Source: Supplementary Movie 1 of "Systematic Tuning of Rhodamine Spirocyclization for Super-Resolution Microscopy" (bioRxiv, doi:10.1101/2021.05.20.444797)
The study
The authors chemically modify rhodamine dyes to alter the balance between a fluorescent open form and a non-fluorescent closed (spirocyclic) form, attach them to HaloTag or SNAP-tag ligands, and test them as probes for different kinds of fluorescence microscopy in human U-2 OS cells.

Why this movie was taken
It is part of the test of probe 26, a trifluoroethylamide derivative of the green dye rhodamine 500R carrying a HaloTag ligand, for single-molecule localization microscopy. The cells are fixed U-2 OS cells in which the nuclear pore protein Nup96 is endogenously tagged with HaloTag, labelled with 1 µM of 26 overnight. Imaging is in phosphate-buffered saline (pH 7.4), without additives or short-wavelength irradiation. Single greyscale panel of raw camera frames; brightness is fluorescence of the dye. Stated frame rate 100 fps (not specified whether acquisition or playback); no clock is printed. Scale bar 10 µm.

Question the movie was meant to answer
How does the fluorescence signal from the labelled protein behave in space and over time in the raw frames?

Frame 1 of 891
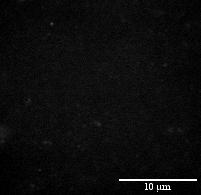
The system is the nuclear pore complex of fixed U-2 OS cells, the channel through which protein and RNA cross the nuclear envelope. Nup96 belongs to the Y-shaped scaffold subcomplex; from other work, each pore carries 32 copies, two in each of eight units on both the cytoplasmic and nuclear rings [PMC10432550]. Here Nup96 is tagged with HaloTag, which binds probe 26 covalently. Fixation has stopped transport and locked the scaffold in place, so changes in signal should come mainly from the dye: its closed spirocyclic form is dark, and reopening restores the fluorescent xanthene. The movie tests whether this switching happens spontaneously in plain buffer, sparsely enough to localize molecules one at a time.

At this moment most labelled Nup96 is probably carrying closed dye, but some light comes from emitters that are not resolved. About a dozen isolated spots stand out from a diffuse haze, which is strongest at the field's centre, falls off toward the lower left, and holds far more total light than the spots. The haze may be open dye on crowded or out-of-focus pores, or unspecific dye and autofluorescence. Neither a crisp nuclear outline nor a pore pattern is visible. The compact spots are probably single open molecules. One frame cannot distinguish closed dye from bleached or unlabelled sites.

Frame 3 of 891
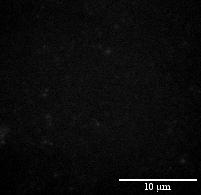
Individual dyes on the fixed Nup96 scaffold appear to be switching in both directions, with some going dark while others light up elsewhere. Most of the compact spots from the first frame have vanished, and a similar small number has appeared at previously dark sites, including a close pair. Fixation makes movement of the pores an unlikely cause. Bleaching could explain the losses but not the new emitters, which fit closed dye opening spontaneously, since no short-wavelength light is applied. Loose dye sticking briefly to the cell could look the same.

If 100 fps is the acquisition rate, two frames span about 20 ms, so many emissions last only tens of milliseconds or less. A few sites, including the diffuse patch at the field's edge, remain lit. They may hold longer-lived open dyes, several labelled Nup96 copies firing in turn, or a nonspecific deposit. With so few emitters on at once, the nuclear outline is still not visible.

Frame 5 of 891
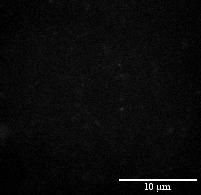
The dyes on the fixed Nup96 scaffold are still turning over, while the total light from the cell is falling. Nearly all the compact emitters from frame 3 have gone dark, including the close pair, and a few have lit at sites that were dark before. This exchange happens within two frames, so many open periods probably last roughly 20 ms or less if 100 fps is the acquisition rate. New emitters keep arriving, so bleaching alone cannot explain the pattern; spontaneous ring opening in plain buffer fits better, though transient sticking of loose dye remains possible.

The diffuse haze is about a fifth dimmer than in frame 1, and fewer spots are on. Because the haze sums many emitters, its smooth fall is unlikely to be chance: open dye is probably bleaching or entering dark states faster than closed dye replaces it. The patch at the field's edge dims too, which fits a cluster or deposit holding several dyes better than one molecule. A faint loop about 1 µm wide is far too large to be a single pore and is probably noise or out-of-focus light.

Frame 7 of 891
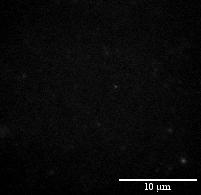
Individual dyes on the fixed Nup96 scaffold keep opening and closing, and one site has now fired twice. The two clearest compact emitters of frame 5 have gone dark, and the brightest spot so far has lit toward the lower right. The same place held a weaker spot in frame 3 and was dark in frame 5, so one dye may have closed and reopened, or two Nup96 copies in one pore may have fired in turn. Its brightness could be a dye open for the whole exposure or two dyes open within one diffraction-limited spot.

A weaker site nearby has been lit at one position in every sampled frame since frame 1. A longer-lived open dye would do this, as would successive firing of the 32 Nup96 copies in a pore, which lie too close together to separate in a raw frame, or stuck dye.

The haze is now about a quarter below its starting level and the edge patch fades with it. Bright new openings show that usable dye remains, but the open population as a whole is still shrinking.

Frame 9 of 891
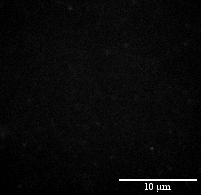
The dyes on fixed Nup96 are still switching briefly and sparsely, and the brightest emitter of frame 7 now looks unlike a lasting contaminant. Its site was lit weakly in frame 3, dark in frame 5, bright in frame 7 and dark again here, so the second emission lasted under about 40 ms if 100 fps is the acquisition rate. Repeated firing at one fixed place favours immobilized dye over a loose dye that stuck briefly; the same dye may have reopened, or another Nup96 copy in the pore fired. The other clear compact emitter of frame 7 has also gone dark. A new one has lit about 4 µm from the brightest site, too far for a fixed pore to have moved, and a few fainter sites have lit elsewhere.

Weak light remains at several sites lit in frame 7. It could come from a dye open for only part of the exposure, or from another Nup96 copy in the same pore. The diffuse edge patch persists but dims along with the general haze, still best explained by several dyes or out-of-focus light.

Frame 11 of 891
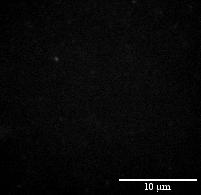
Probe 26 on the fixed Nup96 scaffold is still switching, and one dye, or two in the same spot, now dominates at a site that was dark in frame 9. Frame 9's clearest emitters have gone dark, while a weaker one has lit near the field's upper edge. The new bright spot stands micrometres from any other clear emitter, so its centre could be localized without overlap, which is what the method needs from a scaffold carrying 32 copies per pore.

If a nucleus fills much of this field, it should hold tens of thousands of Nup96 copies, so a handful of emitters would mean that probably fewer than one in a thousand dyes is resolved as a spot at once. More open dye may be hidden in the haze, which has now lost over a third of its starting brightness.

A weak site near the lower corner remains from frame 9, perhaps a longer opening or repeated firing. The diffuse edge patch has lost more than half of its excess over its surroundings, so it is fading faster than the haze. That fits its dyes closing or bleaching and argues against a steadily bright deposit.

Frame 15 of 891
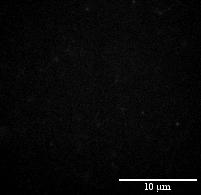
Sites on the fixed Nup96 scaffold are firing more than once, which favours dye bound at fixed positions over loose dye sticking at random. The dominant emitter of frame 11 went dark by the very next frame, yet a weak glow is back within about 0.1 µm of the same place in frame 15. This could be the same dye reopening or another Nup96 copy in the same pore. Near the upper edge, two sites also stay lit or relight at fixed positions.

The brightest emission of frame 11 was absent in frame 9 and gone in frame 12, so it lasted under about 30 ms if 100 fps is the acquisition rate. Another emitter came and went between frames 11 and 15, while separate sites lit elsewhere, the clearest toward the right of the field.

Resolved openings remain brief and well separated, but the pool of open dye keeps shrinking: the haze has lost more than 40% of its light since frame 1, too smoothly for chance. Bleaching or entry into dark states would do this, and the frames cannot tell them apart.

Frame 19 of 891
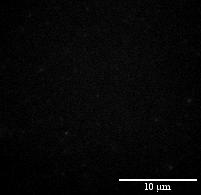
Dyes on the fixed Nup96 scaffold show a spread of emission times, with most sites lit only briefly and a few returning or staying lit. The clearest emitter of frame 15 was dark one frame later, when another lit about 6 µm away, itself gone by frame 19. That second emission lasted under about 40 ms if 100 fps is the acquisition rate. Four or so sites that were dark in frame 15 are now lit, mostly toward the right and lower parts of the field. At least one of them, near the lower right corner, had glowed weakly from frame 3 to 11, so it has refired rather than being newly recruited.

One site near the upper edge is lit in frames 15 to 17 and faintly in 19, always in the same place. This could be one dye open for longer, one reopening, or several Nup96 copies in a pore firing in turn. A fixed position supports immobilized dye but does not prove attachment to Nup96, since dye stuck nonspecifically would look the same.

The haze has now fallen to about half its starting level, so single dyes keep opening against a steadily shrinking pool of unresolved emitters.

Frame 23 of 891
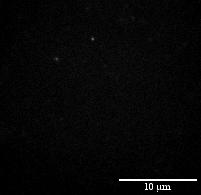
Rare openings are now dominated by single bright bursts, one of them at a site that has fired before. The clearest emitters of frame 19 were dark by frame 20, leaving almost no bright compact spot, and by frame 23 two bright ones had appeared about 5 µm apart. The left one lies within about 0.1 µm of frame 11's dominant emitter, which also glowed in frames 15 and 17. Four sightings at one fixed place, with dark intervals, point to a dye that reopens or to several Nup96 copies in one pore firing in turn, and argue against randomly landing dye. Both emitters opened within about 30 ms if 100 fps is the acquisition rate and could be localized separately.

The lull and recovery suit chance in a small number of independent openings, but they sit on a real decline: the haze is now below half its starting level. Progressive bleaching or shelving of open dye and continued random reopening are therefore both likely.

One weaker site, left of centre, kept its place in frames 19 and 20 and is dark in 23. The faint site near the upper edge glimmers again in frame 23.

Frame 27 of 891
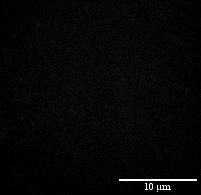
The dyes on fixed Nup96 have fallen into another lull, with almost every detectable molecule closed, otherwise dark or bleached. Both bright emitters of frame 23 were dark one frame later, when two others had lit about 3 µm apart toward the lower right; by frame 27 these were dark too. Each of the four was lit for under about 40 ms if 100 fps is the acquisition rate.

One weak site, left of and below centre, holds its position in frames 23, 24 and 27 and has glowed there on and off since about frame 13. It may be a long-lived open dye, repeated firing within one pore, or nonspecifically stuck dye; its dimness would also fit an emitter out of focus.

Rare, independent openings should sometimes leave almost none lit, so this frame alone does not show exhaustion. The slower trend does show loss: the haze has fallen by more than half since frame 1, and weak spots are several times rarer. Dye that was open at the start is probably bleaching or settling into dark states.

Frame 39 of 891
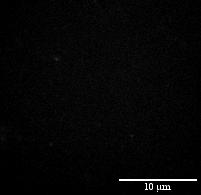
Dyes on the fixed Nup96 scaffold came out of the lull and fired repeatedly, so the near-dark frame 27 was a chance low on top of a slower decline. Two bright emitters lit about 9 µm apart in frame 29, two closer ones were on toward the lower right in frame 33, and another bright pair lit near the upper edge in frame 35. The first and last pairs were missing from the frames two before and two after, so they lasted under about 40 ms if 100 fps is the acquisition rate. One of the lower-right emitters was on from frame 31 to 35, about 50 ms.

A few sites recur. The brightest spot in 39 was faint in 37 and lies on the site that fired in frames 11 and 23, now at least its third distinct emission. The weak site left of and below centre glows at one position in most frames from 27 to 37, then fades by 39, and another below it is seen from 33 to 39. Longer openings, repeated firing within one pore, or stuck dye could each explain these.

The haze is down by almost two thirds since frame 1, so the unresolved open pool keeps draining even while single dyes open brightly.

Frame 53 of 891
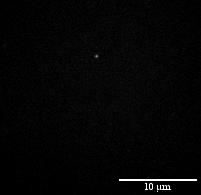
Dye on the fixed Nup96 scaffold now shows longer or repeated emission at several fixed sites, alongside the brief bursts. The lower-left site seen since frame 33 stays lit to about frame 45 and is dark by 47, a span of about 120 ms if 100 fps is the acquisition rate. The same place had also glowed in frames 1, 3 and 15, so it fires in separate episodes, which argues against a permanently bright deposit. Two sites near the centre, about 1.6 µm apart, each held their position for several frames, one from 41 to 45 after an earlier burst in 29, the other from 49 to 51. They are too far apart to share a pore. One dye opening repeatedly or several Nup96 copies firing in turn would fit; the blur of the second suggests an out-of-focus emitter.

By frame 53 these have closed or bleached, and one bright, compact emitter has lit where frame 51 was dark, about 3 µm from the last site. Such a strong, isolated burst probably gives many photons, and so a precise position.

The haze has lost about two thirds of its starting light, and its fall is slowing. Most readily opened dye has therefore probably gone dark already, leaving rarer reopenings.

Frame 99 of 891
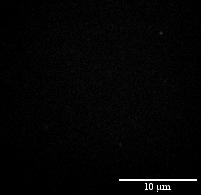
Dye on the fixed Nup96 scaffold keeps firing at low density, mostly as brief bursts, but a few sites glow or refire for much longer. One below centre is lit on and off from about frame 55 to 75, and another near the left edge from 67 to 95, roughly 200 to 300 ms if 100 fps is the acquisition rate. Both hold their place and fade out between episodes, so they are probably one dye reopening, several Nup96 copies in one pore, or stuck dye that blinks.

Other sites turn over quickly. The bright emitter of frame 53 is dark by 61; a strong burst lights at the upper left in 71 and a clear one left of centre in 76; two new ones are on in 99, the brighter toward the upper right. The central emitters in 84 and 91 lie about 2 µm apart, too far for a shared pore, so they are separate dyes.

The haze falls by a further fifth over this stretch, much more slowly than before, and spots are fewer than in the first half second. The early loss of readily opened dye is tailing off.

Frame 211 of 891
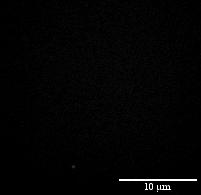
Usable dye on the fixed Nup96 scaffold is now emitting less often, though it has not run out. Clear spots appear at roughly a third of the rate seen between frames 53 and 99 and less than a tenth of that in the first ten frames. Many frames are essentially dark, and others hold a few isolated bursts, such as a bright one left of centre around 117, a group of four in 185 that includes the strongest emission so far, right of centre, and one near the lower edge in 211.

The lower count over more than a second, if 100 fps is the acquisition rate, is too consistent to be chance. Bleaching or shelving of dyes that opened early is a likely cause, with slow spontaneous reopening of closed dye supplying the rest. The haze falls only slowly here, as expected if most of the initial open pool is already gone. Sharp, bright bursts argue against loss of focus.

The emitters in 192 and 211 lie about 3.5 µm apart, so they are separate fixed sites, not a moving pore.

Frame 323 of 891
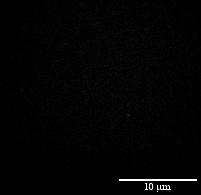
The labelled Nup96 scaffold has settled into rare, scattered emission, without running out of dye that can open. Frames 230, 286 and 304 are essentially dark, 248 holds a few weak glows, and 267 has two emitters about 15 µm apart, one bright and compact. A cluster of openings then follows from 273 to 281, with five or so spots lit together in 279, mostly in the left half and including the brightest emission so far. By 323 one weak spot remains clear, about 4.5 µm from the bright site of 267 and so in a different pore.

These bursts show that an individual dye, or two in one pore, can still give a strong, well-focused signal. The lower activity since the early frames therefore reflects fewer openings, not dimmer molecules or general loss of focus. The rate is about the same as between frames 99 and 211, and the haze is nearly level. An early loss of readily opened dye, followed by slow opening from a large closed reserve, would fit; openings together in 279 may be no more than chance.

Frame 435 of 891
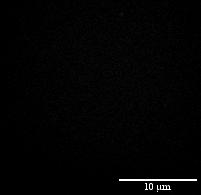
Dye on the fixed Nup96 scaffold is still opening across the field at about the same low rate, and two sites fire for unusually long. One just right of centre is on from 399 to 403 and again in 407, and fainter in 409 about 1.5 µm away a different spot takes over. Another at the upper left is lit from 411 to 423, about 130 ms if 100 fps is the acquisition rate, at a place that held a spot in frame 1, with a weak neighbour just over 1 µm away. One long opening, a reopening dye or several Nup96 copies in one pore could each do this, and so could stuck dye.

Other emitters are brief and scattered: toward the lower right in 342, about 4 µm away in 360, left of centre in 379 and near the lower right corner in 398. By 435 only one weak spot near the upper edge remains, about 0.8 µm from one in 398 and so probably in a neighbouring pore.

Part of the apparent rise comes from the two persistent sites, so it is weak evidence about the reserve. A closed pool that reopens slowly fits the level rate, but slow bleaching could hide in such small numbers.

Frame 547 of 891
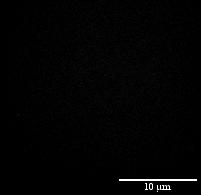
Dye on the fixed Nup96 scaffold keeps opening rarely, and individual openings are still bright. Strong, compact emitters light left of centre in 475, left of and below centre in 491, to the left again in 511 and at the lower right in 525, with several more between 493 and 503. Quiet gaps lie between them, the longest about 200 ms from 447 to 467 if 100 fps is the acquisition rate, when no clear spot is seen. Frames 472, 510, 528 and 547 hold only weak glows. Most emitters lie micrometres from those just before and after, so these are separate dyes rather than one long-lived source.

The burst count is slightly below that of the previous interval, a difference small enough to be chance, and bright bursts are as common as before. Slow reopening from a closed reserve still fits, and gradual depletion is not excluded. The dimmer spots could be partial-exposure openings or out-of-focus emitters. With no nuclear outline visible, emitters near the field's edges cannot be assigned to pores and may be nonspecifically stuck dye.

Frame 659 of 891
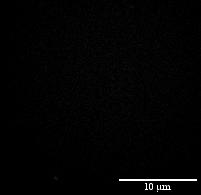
Dye that can still open in the fixed cell keeps firing at the same low rate, across the centre as well as the margins. Bright compact emitters light right of centre in 555, just above the centre in 563, near the left edge in 566, left of centre in 613 and 622, with a weak companion of the last about 1.6 µm away, and right of centre around 601 and 623. Frames 584 and 603 hold little, and 659 has one spot near the lower edge, about 2.5 µm from the nearer spot in 640 and so a separate site. The upper-left site that was lit from 411 to 423 fires again in 603 to 605, again at one fixed place.

Activity is, if anything, slightly above the preceding interval and includes the most bright bursts since frame 99, so there is no sign here of dye running out. The haze is flat. Slow opening from a closed reserve explains this well, with bleaching now too slow to see over about a second. Some emitters at the field's edges may be nonspecifically stuck dye outside the nucleus rather than Nup96.

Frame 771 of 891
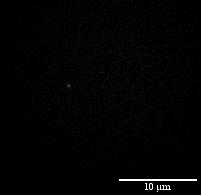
Dye on the fixed Nup96 scaffold goes through its quietest stretch, yet some molecules still open. A strong burst lights at the lower right in 683, and another toward the right in 725, but from about 689 to 735 little else is seen, roughly half a second if 100 fps is the acquisition rate. Activity then returns, with emitters in 737 and 739, a bright one at the left in 751, one near the right edge in 752, others in 763 and 767, and a compact one left of centre in 771, about 8 µm from the nearer spot in 752 and so a separate dye.

Sharp spots during and after the lull argue against lost focus as its cause. A low this deep is uncommon for independent openings at the recent rate but not surprising among many such stretches, and the recovery favours chance. The count for the whole interval is lower than before, which also allows gradual bleaching of the usable dye.

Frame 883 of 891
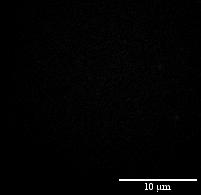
Near the end of the movie, dye on the fixed Nup96 scaffold still opens spontaneously, so usable dye has thinned without running out. Frame 790 has two weak spots at the left, about 3 µm apart, 808 is dark, and 827 holds only a faint glow. From 833 to 839 at least six separate sites light across the field, one emitter follows toward the right in 846, a bright pair about 3.5 µm apart lights at the left in 859, and three compact ones are on in 864, two of them right of centre about 3.7 µm apart. By 883 these are dark and only weak light remains at the right. Most successive emitters lie 2 µm or more apart, so they are probably separate dyes in different pores.

This renewed firing shows that the earlier quiet stretch was not exhaustion. The rate is close to that since about frame 99 and far below the dozen or so spots in frame 1, and the haze is flat at a small fraction of its first value. An early loss of readily opened dye, with slow reopening from a closed reserve, still fits best.

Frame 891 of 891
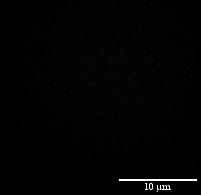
The movie closes with almost all the detectable dye on the fixed Nup96 scaffold dark, after one weak site outlasted the usual brief opening. A faint spot toward the right of the cell keeps its place, within a few tenths of a micrometre, in frames 883, 884 and 887. It is barely above noise in 888 and gone by 891, giving about 40 ms or more of continuous or repeated emission if 100 fps is the acquisition rate. One dye open for longer, or several Nup96 copies firing in the same or neighbouring pores, would fit; its dimness leaves stuck or out-of-focus dye possible. A second weak glow in 883 is gone one frame later.

A dark last frame does not show exhaustion, since earlier near-dark frames were followed by new bursts. Overall, brief, well-separated emissions without short-wavelength light support spontaneous switching, with probable early loss of usable dye. The raw frames alone cannot separate closed dye from bleached, or prove that each emitter sits on Nup96.

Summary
Nup96 is a scaffold protein of the nuclear pore complex, present in 32 copies per pore [PMC10432550]. In these fixed cells the scaffold should be immobile, so changing signal mainly reports its bound dye, probe 26, moving between open fluorescent and dark states. If 100 fps is the acquisition rate, the movie lasts about 8.9 s. It starts with about a dozen spots on a diffuse haze that holds most of the light. The haze falls by half within about 20 frames (0.2 s), by about two thirds by frame 53 and three quarters by frame 99, then only creeps down. Clear spots thin with it, from about seven per frame in the first ten frames to two per frame before frame 99 and between 0.5 and 0.9 per frame from then on. Individual bursts stay bright and sharp throughout, and chance lulls, the deepest around frames 689–735, are followed by new firing. Early bleaching or shelving of readily opened dye, followed by slow reopening from a closed reserve, would explain this; the frames do not establish it.

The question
Largely answered for the raw signal. In space, it is isolated compact spots, usually micrometres apart, over a fading haze; no crisp nuclear outline or pore ring appears in any frame. In time, most emissions are brief: of about 340 followed in every second frame, nearly nine in ten were seen only once, so they lasted under about 40 ms. Other spontaneously blinking rhodamines on HaloTag also stay on for about 10 ms [PMC13167466]. A few sites glowed or refired for 100 to 300 ms. New sites lit to the end without added short-wavelength light, which fits spontaneous blinking sparse enough for single-molecule localization. The movie does not show whether dark dye is closed or bleached, whether each spot is one molecule, or whether each sits on Nup96.

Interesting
Sites fire repeatedly. About one site in eight fires in separate episodes, roughly three times the number expected if the bursts were scattered at random on this scale. One site left of centre lights in frames 11, 15–17, 23, 37–39 and 59 within about 0.1 µm. One dye may have reopened, or several Nup96 copies in one pore fired. Confidence in the repeats is high, in the cause low. Sparsely labelled cells would separate these.

The early decline is not shared by the companion movies. The same probe on Cep41 starts nearly level, with only a slow fall in background and spot rate, and probe 33 on Nup96 also stays nearly steady. Those recordings may have begun after earlier illumination, and their display scaling differs, so the cause may be the light history rather than the probe. Dark pauses and uncompressed data recorded from the first exposure would test recovery.

Where the later bursts fall may carry the cell's shape. Early spots are spread evenly, but after frame 99 about three times as many bursts fall in the upper left as in the upper right, although the background is brighter at the upper right. Illumination alone should not do this, so part of a nucleus, or its part in focus, is a possible reason. With probe 33, accumulated spots fill a compact oval; here they do not form one cleanly. Some emitters could be in cytoplasmic pore stacks (annulate lamellae), which occur in U2OS cells [PMC13180977], or be stuck dye. Confidence is low. A nuclear-envelope co-stain and untagged cells would distinguish these.

